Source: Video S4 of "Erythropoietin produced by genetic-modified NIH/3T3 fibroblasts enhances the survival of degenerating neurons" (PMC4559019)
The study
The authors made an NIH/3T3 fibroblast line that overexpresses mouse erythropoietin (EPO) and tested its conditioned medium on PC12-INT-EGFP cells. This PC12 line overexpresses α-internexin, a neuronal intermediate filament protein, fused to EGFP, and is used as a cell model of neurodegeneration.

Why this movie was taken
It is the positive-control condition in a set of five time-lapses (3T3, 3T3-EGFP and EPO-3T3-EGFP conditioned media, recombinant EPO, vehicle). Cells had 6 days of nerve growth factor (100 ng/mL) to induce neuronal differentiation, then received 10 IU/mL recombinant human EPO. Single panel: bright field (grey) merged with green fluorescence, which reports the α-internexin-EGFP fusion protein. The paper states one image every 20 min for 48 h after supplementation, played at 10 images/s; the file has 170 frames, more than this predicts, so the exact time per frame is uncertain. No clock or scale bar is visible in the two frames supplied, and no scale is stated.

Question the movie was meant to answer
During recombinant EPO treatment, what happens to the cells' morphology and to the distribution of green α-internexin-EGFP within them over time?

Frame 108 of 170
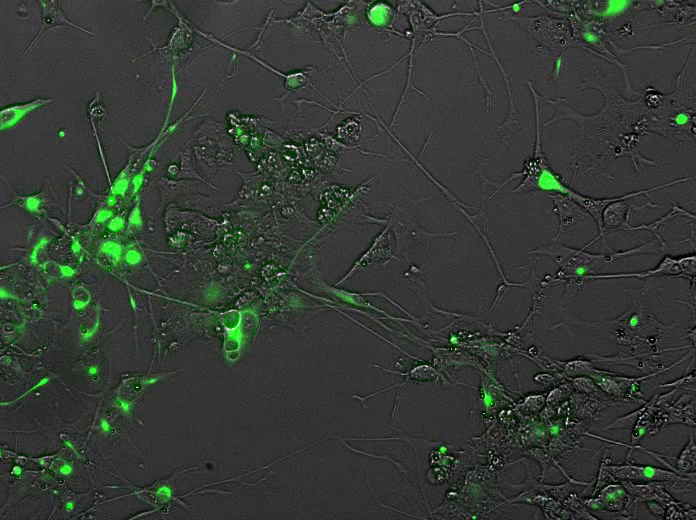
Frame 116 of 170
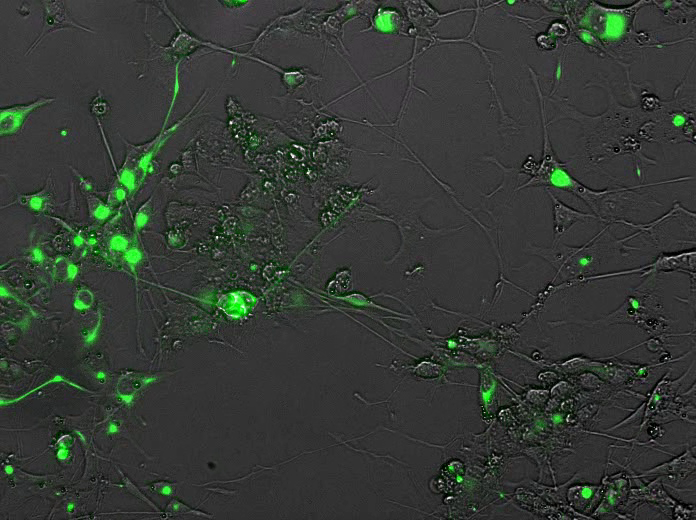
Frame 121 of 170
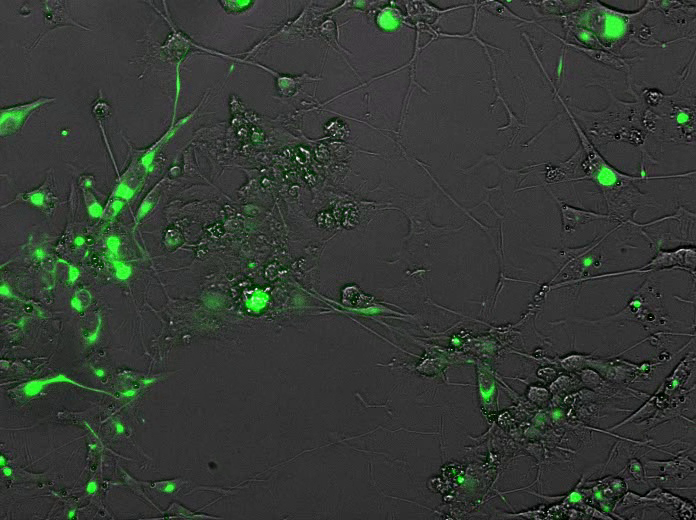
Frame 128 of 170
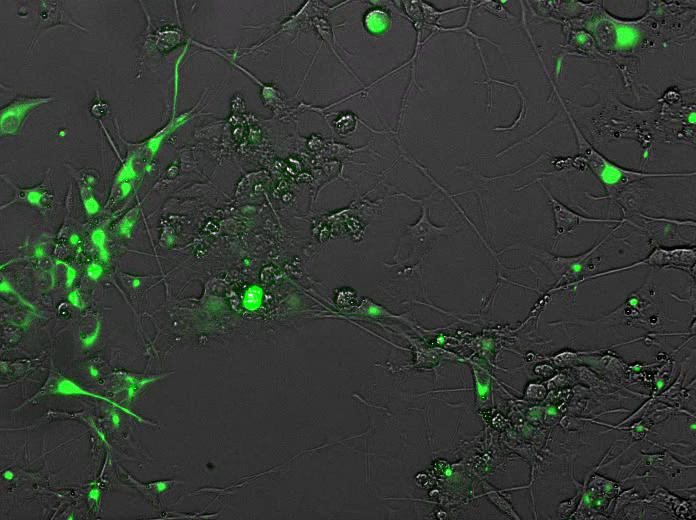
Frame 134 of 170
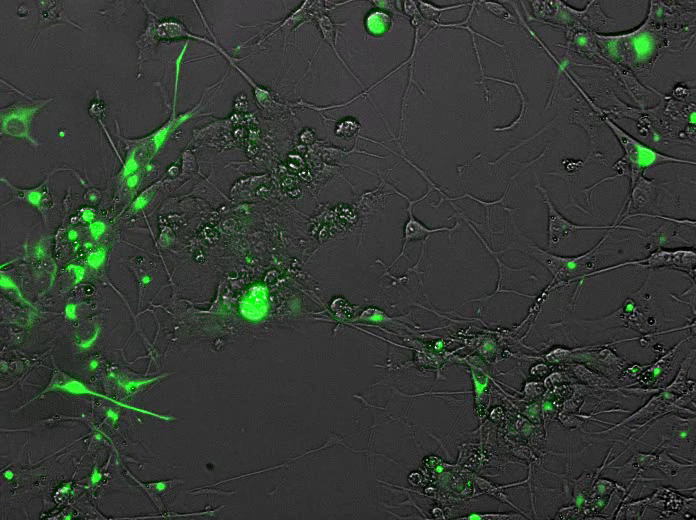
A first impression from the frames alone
Two-stage death: collapse with protein retained, a long pause, then swelling and sudden rupture. Seen: the cell contracts abruptly into a lumpy bright body (by 116), stays compact to about 131, enlarges strongly by 134 and has lost most signal by 136. Established: apoptosis without a phagocyte can proceed to secondary necrosis, and gasdermin-E- or NINJ1-driven rupture follows apoptotic commitment in other cells. Inference: the pause separates commitment from membrane failure, so a snapshot EGFP readout would score this cell as bright and present while it is already dying. The earlier loss on the upper edge (26-27) also followed enlargement, so swelling then rupture may recur in this line. The vehicle movie has a similar event, so it need not be EPO-specific.

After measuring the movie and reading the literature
Dying cells shrink, wait hours, then burst
Six neuron-like cells in four of five movies shrank into a compact lump, kept their green protein for hours, then swelled and lost about two thirds or more of it within one or two frames, with or without EPO.

What cannot be tested here comes first. The movies carry no death marker, so apoptosis, caspase action, GSDME and NINJ1 are all unproven; and I picked cells that lose their green, so I do not know what fraction of contracted cells rupture.

What is seen is firm. The index cell is spread through frame 115, contracts at 116-117, stays compact to 130, balloons at 131-135, and at 136 keeps 34-38% of its masked green, then 27-29%. Debris remains where the balloon was. The rest of the field does not dim and sharpness holds.

The same order occurs in 6 events in 4 of 5 movies: two with recombinant EPO, one in vehicle, two in 3T3 medium and one in EPO-3T3 medium. None was found in 3T3-EGFP medium, with an insensitive detector. It is therefore not exclusive to EPO, and rates cannot be compared. Contraction to loss takes 8-10 frames in 5 of 6 cells, roughly 2.3-3.3 h, and 20 frames in the index cell, roughly 5.6-6.7 h. The long pause is the outlier.

Loss reached 66% or more within two frames in 6 of 6. Display clipping affects four cells, but two with almost no clipped pixels lose over 70% in one frame, so the loss is real. The vehicle cell is slower, with 57% left after one frame, and leaves a pale ghost.

The best reading is apoptosis-like contraction followed by secondary necrosis. This line and its peripherin sister show caspase activation, and blebbing then ballooning is the known course in macrophages (PMC5216131). Primary necrosis with a contracted prelude is not excluded. Contraction or rounding alone is no death sign: one rounded cell divided, and a bright vehicle body lasted to the end.

The paper mentions 'more dying cells' and endpoint PI counts, not this sequence. Figs 3 and 4 are fixed 24 h stains. Fig S3 could not be opened. Because survival was scored by PI, the possible consequence is that compact cells with intact membranes were counted as alive; that is inference.

This is an ordinary death sequence, now timed in six cells. The one less ordinary hint is that much of a filament-protein fusion leaves at once, as a soluble or cleaved pool would. PI plus a caspase reporter in time-lapse, and a blot of the medium, would test it.

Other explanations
(1) Primary regulated or calcium/calpain necrosis with a contracted prelude, about 17%. For: ballooning and rupture; calpain active in the sister line. Against: contraction and compact phase come first in 6 of 6. Not excluded without markers.
(2) Body detaches or leaves focus, about 4%. For: crowded cluster in the index case. Against: remnant in place in 6 of 6, steady background, ghost in the vehicle cell.
(3) Engulfment by a neighbour with quenching, about 3%. For: vacuolated cells nearby. Against: balloon first, loss in 1-2 frames.
(4) Display or acquisition artefact, about 1%. Against: two events with almost no clipping lose over 70%.
EPO-specific effect: counts speak against exclusivity (3 of 6 events are in vehicle or 3T3 medium). Rates are not comparable.

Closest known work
Nearest opened: PMC5216131. Time-lapse of etoposide-treated macrophages shows blebbing, then swelling and ballooning as secondary necrosis, with DFNA5/GSDME tested. Same order; differs in cells, trigger and molecular proof.
PMC10657445 (opened): NINJ1 needed for LDH release in secondary necrosis; swelling activates NINJ1.
PMC3428284 (opened): same PC12-INT-EGFP line, caspase-3 and rescue, no per-cell sequence in passages read.
PMC3282651 (opened): sister peripherin line, TUNEL, calpain, caspases.
Not opened, abstracts only: PMC12697764 (GSDME-independent secondary necrosis), PMC10329692 (neuronal cells recover from blebbing).
What is left as new: only the single-cell timing and the abrupt loss of an intermediate-filament fusion in this line.

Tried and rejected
First ROI too low, redone. Strict detector: 15 hits in five movies, of which 4 are true losses (main 26 and 135, vehicle 137, 3T3 22) and one is the contraction of the index cell (115); the hits I inspected among the rest were mostly cells moving, touching or leaving. Relaxed detector: 68 hits, adding the dim 3T3 cell and flagging the EPO-3T3 cell; most other hits not inspected, and those inspected were false. Counts are therefore minimums, not rates. Results against a simple reading: a rounded EPO-3T3 cell that divided; a persistent bright body in vehicle; slower loss in vehicle, 57% left after one frame; variable delay.

